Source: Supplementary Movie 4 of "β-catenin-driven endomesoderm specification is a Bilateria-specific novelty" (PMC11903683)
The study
The authors tag the endogenous β-catenin of the sea anemone Nematostella vectensis with superfolder GFP (knock-in line) and film living embryos to study β-catenin signalling in germ layer specification and body axis patterning. β-catenin is a component of cell contacts and also a signalling protein that can enter nuclei.

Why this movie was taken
It is the drug-treated counterpart of films of untreated embryos, and the second of two example embryos. The embryo was kept from 1 h after fertilisation in 5 µM alsterpaullone, a GSK3β inhibitor used to activate β-catenin signalling. Green is sfGFP-β-catenin, the only channel. The embryo is held in low-melting agarose. Spinning disk confocal, 20x objective; each frame is a maximum-intensity projection of 25 planes over 120 µm. Single panel; 102 frames, nominally one every 5 min, stated to cover about 9 h, starting at an early cleavage stage. No clock or scale bar is visible in the first and last frames.

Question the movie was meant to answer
Where in the embryo and in its cells is tagged β-catenin seen over time under GSK3β inhibition, and how does the embryo's form develop?

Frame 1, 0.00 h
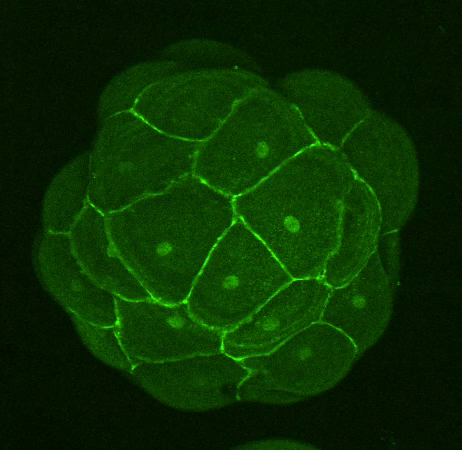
The embryo is a *Nematostella* cleavage stage, a ball of large blastomeres whose tagged endogenous β-catenin serves two roles. One pool binds cadherins at cell contacts. In other animals, a second, soluble pool is normally phosphorylated by GSK3β within the destruction complex and degraded; when spared, it enters nuclei and works with TCF to switch on genes. Older *Nematostella* work placed this signalling at the animal, future oral side, but the endogenous tag puts nuclear β-catenin in the future ectoderm, opposite the gastrulation site and excluded from the future mesoderm (PMC12381260). Alsterpaullone should block GSK3β and spare β-catenin in all cells, so the film tests whether nuclear β-catenin loses that restriction and how the embryo then shapes itself.

About twenty blastomeres face us, bulging outward but already joined: β-catenin lines their shared borders and is strongest at many of the corners where several cells meet, while their free outer surfaces carry little. Most of the cells nearest us also hold β-catenin in a single round nucleus, brighter than the surrounding cytoplasm, which suggests that they are in interphase. Nuclei look fainter or absent toward the edge, which may reflect depth, mitosis or real differences between cells. Nuclear entry is therefore already widespread on this face. Two untreated embryos filmed the same way show no clear nuclear signal at the 32-cell stage, so the drug is probably responsible, although the stages are matched only by cell size.

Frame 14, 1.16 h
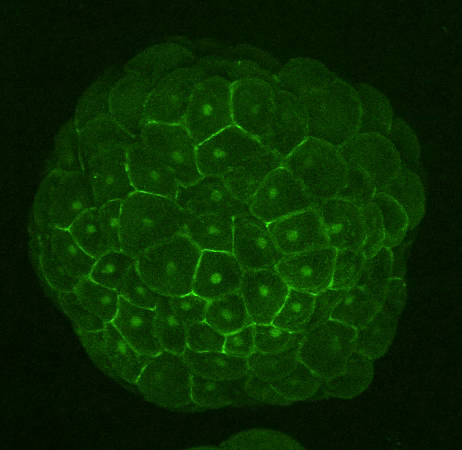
The embryo completes two rounds of cleavage, and nuclear β-catenin is emptied and refilled with each cell cycle. Within each round, β-catenin first vanishes from the nuclei, beginning in some cells slightly before their neighbours, and the cells then round up without visible nuclei; this fits nuclear envelope breakdown releasing the pool into the cytoplasm. Daughters then regain small, faint nuclei. Compared at their fullest, nuclei rise from about 2.4 times the cytoplasm in the first interphase to about 3.3 times in the next, so cycle phase alone does not explain the gain. β-Catenin may be accumulating, but untreated embryos also brighten their nuclear pool on one side over successive early cleavages, so the rise itself need not come from the drug.

That interphase filling reached almost every visible cell, including those near the edge, so their earlier faintness was probably depth or cell-cycle timing rather than fixed exclusion. The few cells now lacking clear nuclei may simply lag.

Adhesion cycles too: cells flatten together in interphase and bulge at division. The blastomeres are now smaller and several times more numerous, with β-catenin bright on some borders but faint on others, probably new division walls whose junctions are still assembling.

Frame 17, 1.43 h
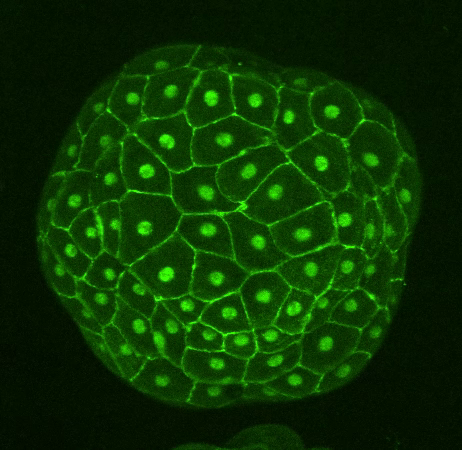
The embryo spends this interval in one interphase, with no visible division, and its cells rebuild both β-catenin pools. Nuclei fill and enlarge fastest in the first five to ten minutes, then more slowly. The cells that lacked clear nuclei at 1.16 h, mostly along one flank, fill last but do fill, which supports a cell-cycle lag over exclusion. β-Catenin now stands well above the cytoplasm in nearly every visible nucleus. Untreated embryos filmed at similar cleavage stages load nuclei on one side and leave many cells of the same face with contacts only, so this even filling is what GSK3β inhibition predicts, although the hidden face is not seen. Import through re-formed nuclear envelopes probably drives the quick rise; reduced degradation could enlarge the pool being imported.

At the borders, faint or broken walls become continuous, thin β-catenin lines, while rounded blastomeres flatten into polygons and the embryo's outline smooths. Cadherin contacts probably mature as mitotic tension relaxes, letting neighbours spread against each other into an epithelium-like sheet.

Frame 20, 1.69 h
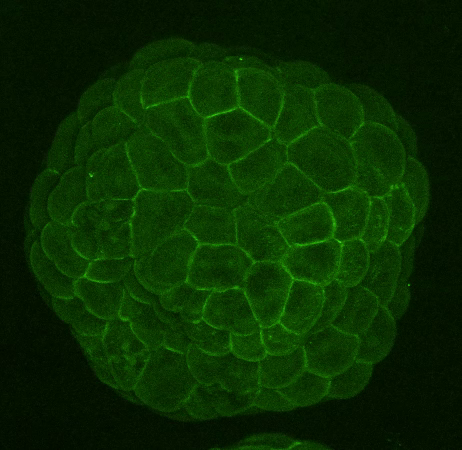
The embryo enters another mitosis, nearly in synchrony, and β-catenin empties from all visible nuclei within about ten minutes. The loss sweeps across the tissue: nuclei in the middle of this face fade first, while many toward the margins stay bright for one frame longer, then clear too. Cytoplasm brightens slightly as nuclei fade, favouring release by nuclear envelope breakdown over destruction, with dilution into a much larger volume. GSK3β inhibition therefore does not hold β-catenin in nuclei through mitosis, so any gene activation it drives probably comes in pulses, limited by these short interphases.

Contacts outlast the nuclear pool. β-Catenin borders stay continuous at first, then dim and become uneven as cells round up and the embryo's smooth outline turns lobed. Mitotic cortical tension probably shrinks the contacts without dissolving them. Most cells look undivided, but a few along one flank have mottled surfaces and crinkled edges, possibly early cleavage furrows.

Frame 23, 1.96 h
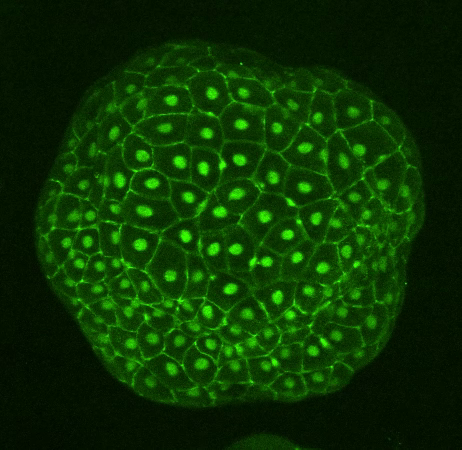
The embryo completes another nearly synchronous division, and its daughters, smaller and roughly twice as numerous, reload their nuclei with β-catenin. Small, faint nuclei return first over one flank and much of the visible face, while lobes at the opposite margins still lack them. The flank with mottled, crinkled cells at 1.69 h is among the earliest, supporting their reading as early furrowing. Nuclei then enlarge and brighten while the surrounding cytoplasm darkens, as expected if import concentrates an existing pool; continued sparing from degradation may add to it. Nearly every visible cell participates, with edge nuclei dimmer, perhaps from depth.

Borders, gapped just after division, reconnect into a continuous network as cells flatten. Bright wedges appear at some borders, probably tilted walls seen through the projection. The outline is most lobed just after cleavage and smooths into broad facets with a shallow dent, and cells crowd in bands below the centre and along one flank. The wall therefore seems to deform around division and to recover as its cells spread; untreated *Nematostella* blastulae are known to dent and re-expand with cleavage cycles, so this need not reflect the drug.

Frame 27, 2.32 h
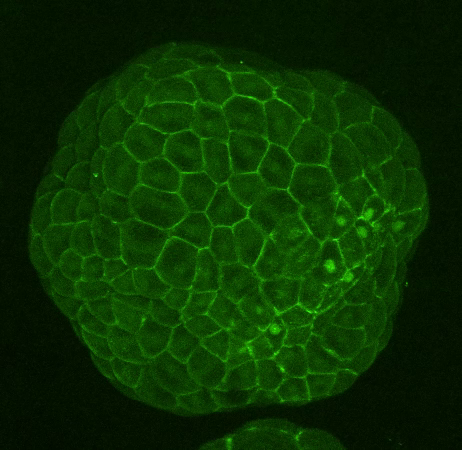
The embryo finishes a short interphase and enters mitosis again, emptying nuclear β-catenin less synchronously than before. Nuclei across the face stay filled for about ten minutes, become slightly mottled, perhaps as chromatin condenses, and then most clear within about five minutes. Cells along and near the crowded flank noted at 1.96 h, plus a few at the opposite margin, hold out longer; now only a handful in or beside the crowded bands keep bright nuclei. Neighbours differ too, so each cell probably times its own mitotic entry. Crowding might delay it, or these cells may share a slower lineage or position in the embryo.

Cytoplasm brightens as nuclei empty, and recently emptied cells near that flank look mottled, again favouring release by envelope breakdown over degradation. The late nuclei therefore probably reflect timing, not selective retention.

Contacts persist as a continuous, thin β-catenin network. Cells round up and lobes return to the outline, especially on the early-clearing side, consistent with rising mitotic tension, but few if any have visibly divided.

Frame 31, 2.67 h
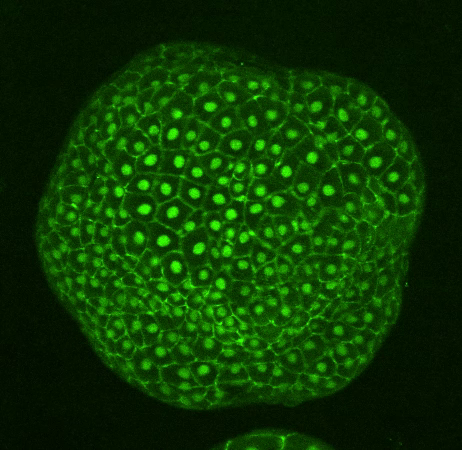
The blastula divides again, and its wall buckles inward before springing back. About five minutes into the interval, deep folds cut across the face as a wave of division passes: cells on one side already have small daughter nuclei, while those on the late flank stay rounded without any. The folds remain deep for another five minutes, then shrink and are gone by the end, as cells flatten and β-catenin contacts reconnect. Mitotic rounding and weakened contacts probably make the wall pliable, and interphase cohesion stiffens it again. Untreated *Nematostella* blastulae are also known to pulse with cleavage, so this is not gastrulation. The two untreated embryos filmed alongside keep a steadier outline, however, so a contribution from the drug or from mounting stays open.

Nuclei reload in the same order as division, and β-catenin now fills nearly every visible nucleus. The crowded flank that emptied last still has a patch without clear nuclei, supporting delayed timing over selective retention. The daughters are smaller and far more numerous, and cells near the closing folds remain crowded.

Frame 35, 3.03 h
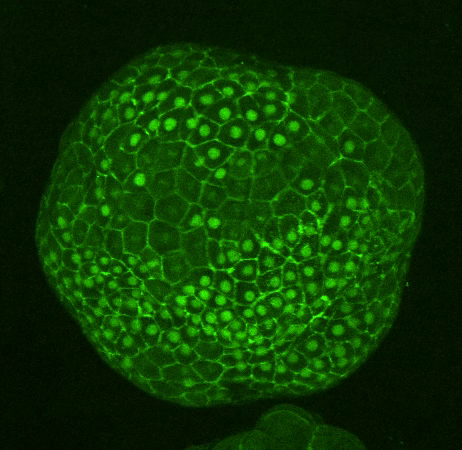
The blastula finishes another interphase and enters mitosis in patches, so its synchrony is weakening. β-Catenin stays in the nuclei for roughly ten minutes while the sheet stays smooth. By 2.94 h, cells along one margin and a few central cells have emptied, and several remaining nuclei look mottled. Over the next five minutes, much of the central band and parts of the margins clear, leaving isolated filled nuclei among emptied neighbours. This fits cells entering mitosis on their own clocks, with neighbours still loosely coordinated.

Many of the broad central cells have emptied, while the small, crowded cells on the late flank keep their nuclei again, as does one less crowded group across the face. Size or crowding may therefore influence timing, as nuclear-to-cytoplasmic ratio does in some other embryos, but lineage could too. The patchwork of nuclear β-catenin probably reflects cell-cycle phase and should not be read as an axial pattern.

Emptied cells keep thin, continuous β-catenin contacts, and most have not visibly divided, so folding has not restarted.

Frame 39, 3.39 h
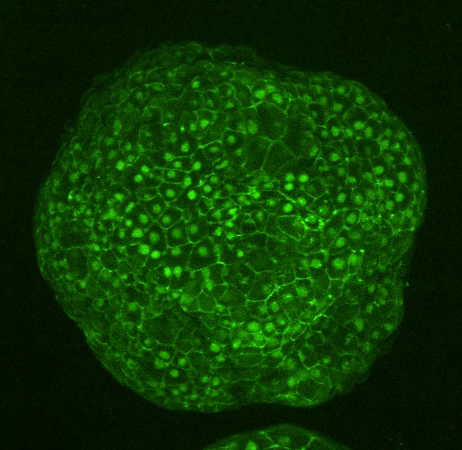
The blastula's mitotic wave now takes so long to cross that early and late regions are almost in opposite phases. The broad central cells that emptied by 3.03 h regain small, often lobed β-catenin-positive nuclei by 3.21 h, while the crowded flank is still in its previous interphase. By 3.39 h the central daughters hold round, bright nuclei inside sharp polygonal contacts, whereas part of that flank has emptied and the rest is fading. The lag has grown from under ten minutes in the 2.32 h mitosis to roughly 20–25 minutes, about half a cycle. Because the flank's nuclei do clear, delayed timing rather than selective retention is again supported. The upper group that also held out empties in between, leaving a patch of large, undivided cells without nuclei.

The wall bulges and dents locally as division passes, without the deep folds seen across the face at 2.67 h. Staggered division probably leaves stiffer interphase cells beside pliable mitotic ones, so the blastula no longer buckles as a whole.

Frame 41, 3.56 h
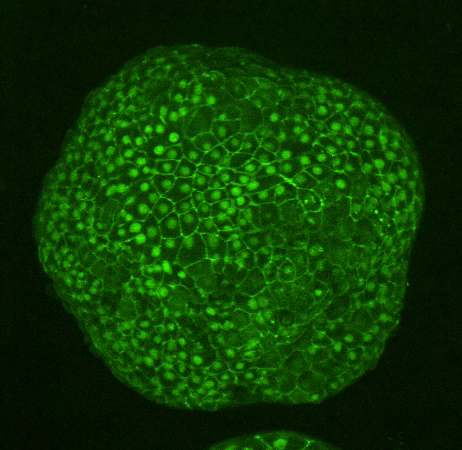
The blastula carries its division wave further, and the two sides of this face now swap phase. The upper patch of large cells that lacked nuclei at 3.39 h is partly replaced by smaller cells with round, β-catenin-filled nuclei, though a few large, empty cells remain there, and emptied areas toward the lower margin regain clusters of small nuclei. That return is what delayed mitosis predicts, so the upper patch does not look like a zone excluded from nuclear β-catenin. Meanwhile several nuclei still filled in and beside the late flank clear, leaving broad cells with diffuse β-catenin; a few large cells elsewhere are also empty.

The central daughters stay in interphase throughout, so their nuclear pool persists while their neighbours cycle. Their β-catenin contacts join into a sharper, more continuous polygonal network, and the marginal notches become shallower. Junctions probably mature and stiffen the sheet as most cells leave mitosis, while contacts remain faint and uneven across the late region.

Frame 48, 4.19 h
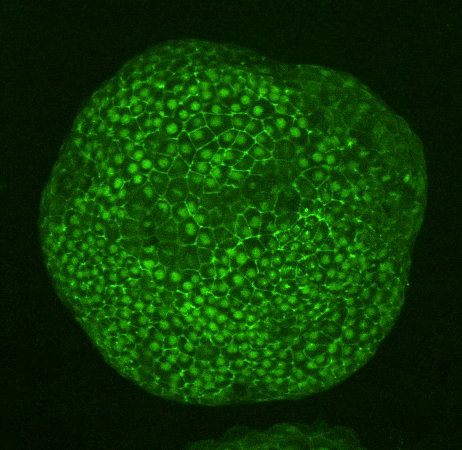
The blastula reaches a nearly shared interphase, then starts another mitotic wave. The late flank divides and its smaller daughters refill with β-catenin; one lagging patch there, still without clear nuclei at 3.92 h, fills faintly over the next ten minutes or so. By 4.01 h nearly every other visible nucleus is loaded, with no lasting excluded zone. Even so, central nuclei now stand only about twice as bright as the cytoplasm, against more than three times in the 2.76 h interphase. Smaller cells overlapping in the projection could cause this, as could a diluted nuclear pool. Untreated embryos lose clear nuclear β-catenin from the visible face at about this time, so its persistence here points to the drug.

One upper margin then empties by 4.10 h, with a few central cells. By 4.19 h many broad central cells have followed, while the crowded flank keeps its nuclei, so the earlier order largely repeats. The emptied margin bulges beside a dent, probably because mitotic cells are softer than the interphase sheet.

Central cells emptied roughly 40 minutes apart in earlier rounds, but now about 70 minutes apart. The longer cycle let late cells catch up in interphase, and it probably lengthens each pulse of nuclear β-catenin available for gene activation. Slowing of cleavage is common in late blastulae, so it need not reflect the drug.

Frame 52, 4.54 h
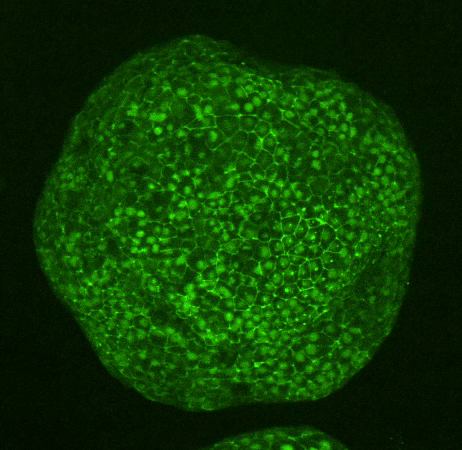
The blastula's mitotic wave moves outward from its early regions, so neighbouring territories again stand in different cycle phases. The upper margin that emptied first regains small nuclear β-catenin spots between 4.28 and 4.37 h, and by 4.54 h holds many round, filled nuclei. Central cells empty further by 4.28 h, and their territory fills with small daughter nuclei, some elongated or paired, from about 4.46 h. The polygonal cells above them keep nuclei until about 4.37 h, then most dim or clear while their β-catenin contacts remain. Patches of the opposite margins empty too, whereas many cells in and beside the crowded late region still hold nuclear β-catenin inside sharp contacts.

Several of these late cells show one compact bright spot over the nucleus. It might be a centrosome, where β-catenin is found in other animals, but this label cannot identify it.

The outline stays lobed, with its dents shifting as division passes; the early bulge flattens as its cells reload, consistent with interphase stiffening.

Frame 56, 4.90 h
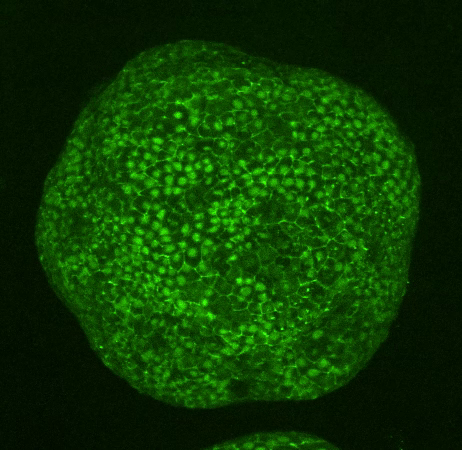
The blastula's mitotic wave reaches the late flank as the early territory returns to interphase. Central daughters enlarge and brighten their β-catenin-positive nuclei, and by 4.72 h many of the cells above them, emptied earlier, have also refilled. Late cells keep filled nuclei until about 4.72 h, then clear from the side nearest the centre, leaving a broad patch of diffuse β-catenin by 4.90 h with a few filled holdouts. A patch at the lower margin also clears by 4.81 h and starts regaining small nuclei.

The late flank now follows the centre by roughly 35–40 minutes, up from 20–25 in the previous round. Cycles have lengthened by a similar factor, from about 45 to about 70 minutes, so the delay stays near half a cycle and probably scales with it rather than reflecting a fixed travel time.

Emptied cells retain thin β-catenin contacts, gapped in places. The compact spots become scarcer as late nuclei clear, without an obvious pair replacing them, so their centrosomal identity remains unsupported. Marginal dents shift, then become shallower, consistent with reloaded cells stiffening the wall.

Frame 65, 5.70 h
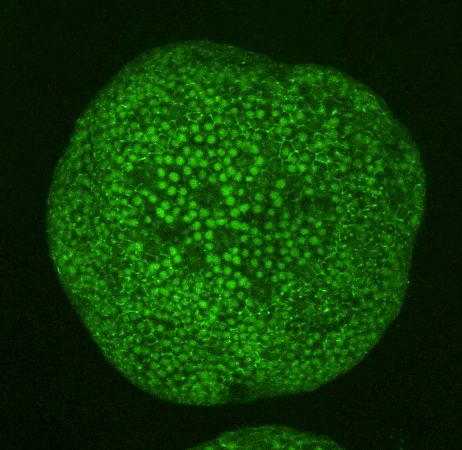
The blastula's late flank completes its division, and the whole face settles into a longer, shared interphase. Small nuclei replace the broad patch of diffuse β-catenin by 5.17 h, and by 5.35 h nearly every visible nucleus is loaded, again without a lasting excluded zone. Flank nuclei remain smaller and dimmer than central ones, probably because they re-formed later.

Most central nuclei, refilled since about 4.5 h, stay round and bright through 5.70 h, so their nuclear β-catenin has now persisted for over an hour. Slower cycling gives any β-catenin-driven transcription a longer window, although this slowing is also expected without the drug.

Mitosis now appears as islands of a few emptied cells, first below the centre by 5.35 h, then scattered through the centre and toward the flank by 5.70 h. The earliest island largely gives way to small nuclei, as expected of division. The sweeping wave is thus breaking up, perhaps into groups of related cells. With few cells mitotic at once, the wall keeps only shallow dents.

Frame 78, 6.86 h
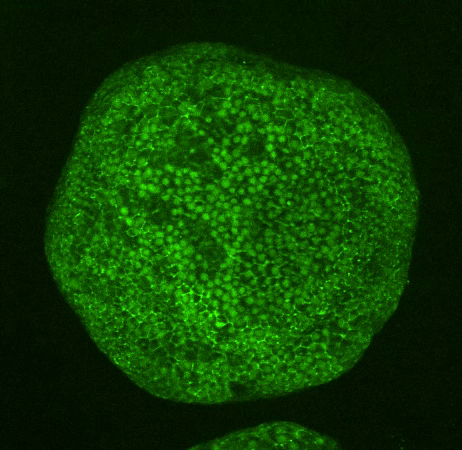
The blastula's cells now divide in local, staggered groups, so nuclear β-catenin becomes a shifting mosaic rather than a face-wide pulse. The central islands merge by 5.88 h into a broad emptied patch, where small, often elongated or paired nuclei appear by 6.06 h, as expected after division. Cells beside it empty next, and by 6.24 h the centre holds round, filled nuclei again, now smaller and more closely packed. Smaller islands then open elsewhere through 6.86 h. Neighbours thus still share some timing, perhaps through common ancestry, and no central territory stays excluded from nuclear β-catenin.

Many central nuclei stand out less from the cytoplasm than at 5.70 h. Smaller, recently reloaded nuclei could explain this, so it need not mean falling β-catenin signalling.

Contacts below the centre sharpen into a honeycomb as cells crowd, probably reflecting a maturing epithelium. The outline becomes rounder, because mitosis probably softens only small areas at once. No lasting infolding suggests gastrulation. The small dark spot at the lower margin is not a tissue pit either: it has stayed in the same place since the first frame while cells divided around it, so it is probably something fixed that blocks the view.

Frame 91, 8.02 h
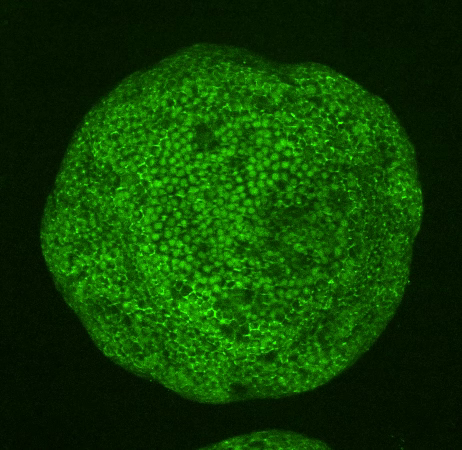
The blastula keeps dividing in small, staggered groups, and its cells go on reloading nuclear β-catenin between mitoses. The islands empty at 6.86 h largely regain nuclei by 7.22 h while others open nearby. Around 7.66 h many central nuclei look small and crowded, as after recent division, and by 8.02 h much of this territory is a regular array of round, filled nuclei. Nuclear access therefore remains widespread. In untreated embryos this is when a patch of cells with very bright contacts constricts and starts to invaginate; no such patch forms on this face.

One area beside the centre, already slightly dim, falls further over this interval, to about 0.7 of the central brightness, with patchy nuclei and visible contacts. Overlapping mitotic islands could explain this, as could a shallow dent that puts cells deeper; lasting exclusion is not shown. Contacts dominate toward the margins, probably partly because the epithelium is viewed obliquely there.

The embryo stays about as round as at 6.86 h. A shallow dent in its upper outline, present since cleavage, looks only slightly sharper, so the wall is not folding in.

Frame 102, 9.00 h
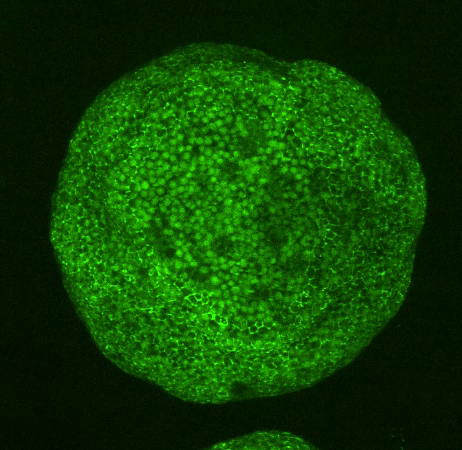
The blastula keeps proliferating in local groups, with nuclear β-catenin lost and regained around each division. Islands without clear nuclei open at the centre by 8.38 h and largely refill by 8.55 h; others appear nearer the left flank by 8.64–8.82 h, then partly refill as new ones open elsewhere. Most central cells stay loaded, so mitosis probably interrupts their β-catenin signalling only briefly. Untreated embryos filmed the same way have by 8 h a face of contacts around dark cell interiors, so this lasting nuclear pool fits GSK3β inhibition.

The dim area beside the centre keeps about 0.7 of the central brightness throughout, far longer than these islands last. Depth in a shallow dent now seems likelier than mitosis alone, especially as faint nuclei remain visible there. Below the centre, a few cells keep bright polygonal contacts around dark interiors throughout; their nuclei may lie deeper, or contain less β-catenin.

The lower left flank draws in slightly, but no patch of constricting cells or gastrular infolding appears. Untreated embryos had begun constricting by about 6.5 h and invaginating by 8 h, at a cell size this embryo has reached, so the absence is probably a drug effect rather than an early stage. It agrees with loss of mesodermal markers under another GSK3β inhibitor (PMC12381260), although the hidden face is not seen.

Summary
The embryo runs β-catenin as two pools: one at cell contacts, which weakens at division but persists, and one in nuclei, lost and rebuilt each cycle. At 0.00 h most blastomeres nearest us already hold nuclear β-catenin. Through early cleavage it vanishes nearly synchronously before division (1.69 h) and returns in almost every visible daughter (1.96 h). Nuclei at their fullest rise from about 2.4 to over 4 times the cytoplasm by 2.05 h, then fall to about twice by 3.9 h and about 1.5 times at 8–9 h, perhaps partly because small cells overlap in the projection. Brightening cytoplasm favours release at nuclear envelope breakdown over destruction, so signalling is probably pulsed.

Synchrony then decays. Deep folds appear around 2.4–2.5 h as a division wave crosses the face, and the wall recovers by 2.67 h. By 3.39 h early and late regions are almost in opposite phases, and by 4.90 h they lie 35–40 minutes apart. Cycles lengthen, so from about 4.5 to 5.7 h most central nuclei stay loaded for over an hour. Afterwards cells divide in local islands. At 9.00 h the embryo is a many-celled blastula with loaded central nuclei and no visible gastrulation.

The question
Tagged β-catenin lies at contacts throughout and in interphase nuclei across the visible face (1.96, 4.01 and 5.35 h). Each early patch without nuclei refilled, showing cell-cycle phase rather than lasting exclusion. Two untreated embryos filmed the same way differ: nuclei load on one side only, opposite the later invagination, and by about 4.4 h the visible face shows contacts only. GSK3β inhibition therefore probably spreads and prolongs nuclear β-catenin. At 9.00 h the evenness is less certain: nuclei are clear centrally, but contacts dominate the margins and one area stays dim, perhaps from depth. Form is clear: a lobed cleavage ball becomes a blastula that folds transiently before 2.67 h and then rounds up. Untreated embryos constrict a patch of cells from about 6.5 h and begin gastrulating by 8 h; no such patch appears here at a similar cell size, in line with loss of mesodermal markers under another GSK3β inhibitor (PMC12381260). The hidden face, the axis and later stages are not shown.

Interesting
1. Late-flank cells repeatedly divide after the centre, with a lag growing from 20–25 minutes (3.39 h) to 35–40 (4.90 h), each about half a cycle. Regional clocks may differ by cell size or lineage. The lag is fairly certain, its cause unknown. Nuclear and membrane markers with lineage tracking, in treated and untreated embryos, would test this.

2. The wall folds deeply when division is nearly synchronous (2.41–2.50 h) but only dents locally once it is staggered. Mitotic softening could explain this; I am moderately confident of the association, less of the mechanism, since smaller cells or other mechanical changes could contribute. The untreated embryos keep a steadier outline, so mounting or the drug may matter too. Delaying mitosis locally and measuring tension by laser ablation would help.

3. From about 8.0 to 9.0 h, a few cells below the centre keep bright polygonal contacts around dark interiors, resembling most cells of untreated embryos at this age. They may hold less nuclear β-catenin or stronger junctions, or their nuclei may lie deeper. Confidence is low. Individual optical planes with a nuclear marker, then cadherin and target-gene staining, would separate these.

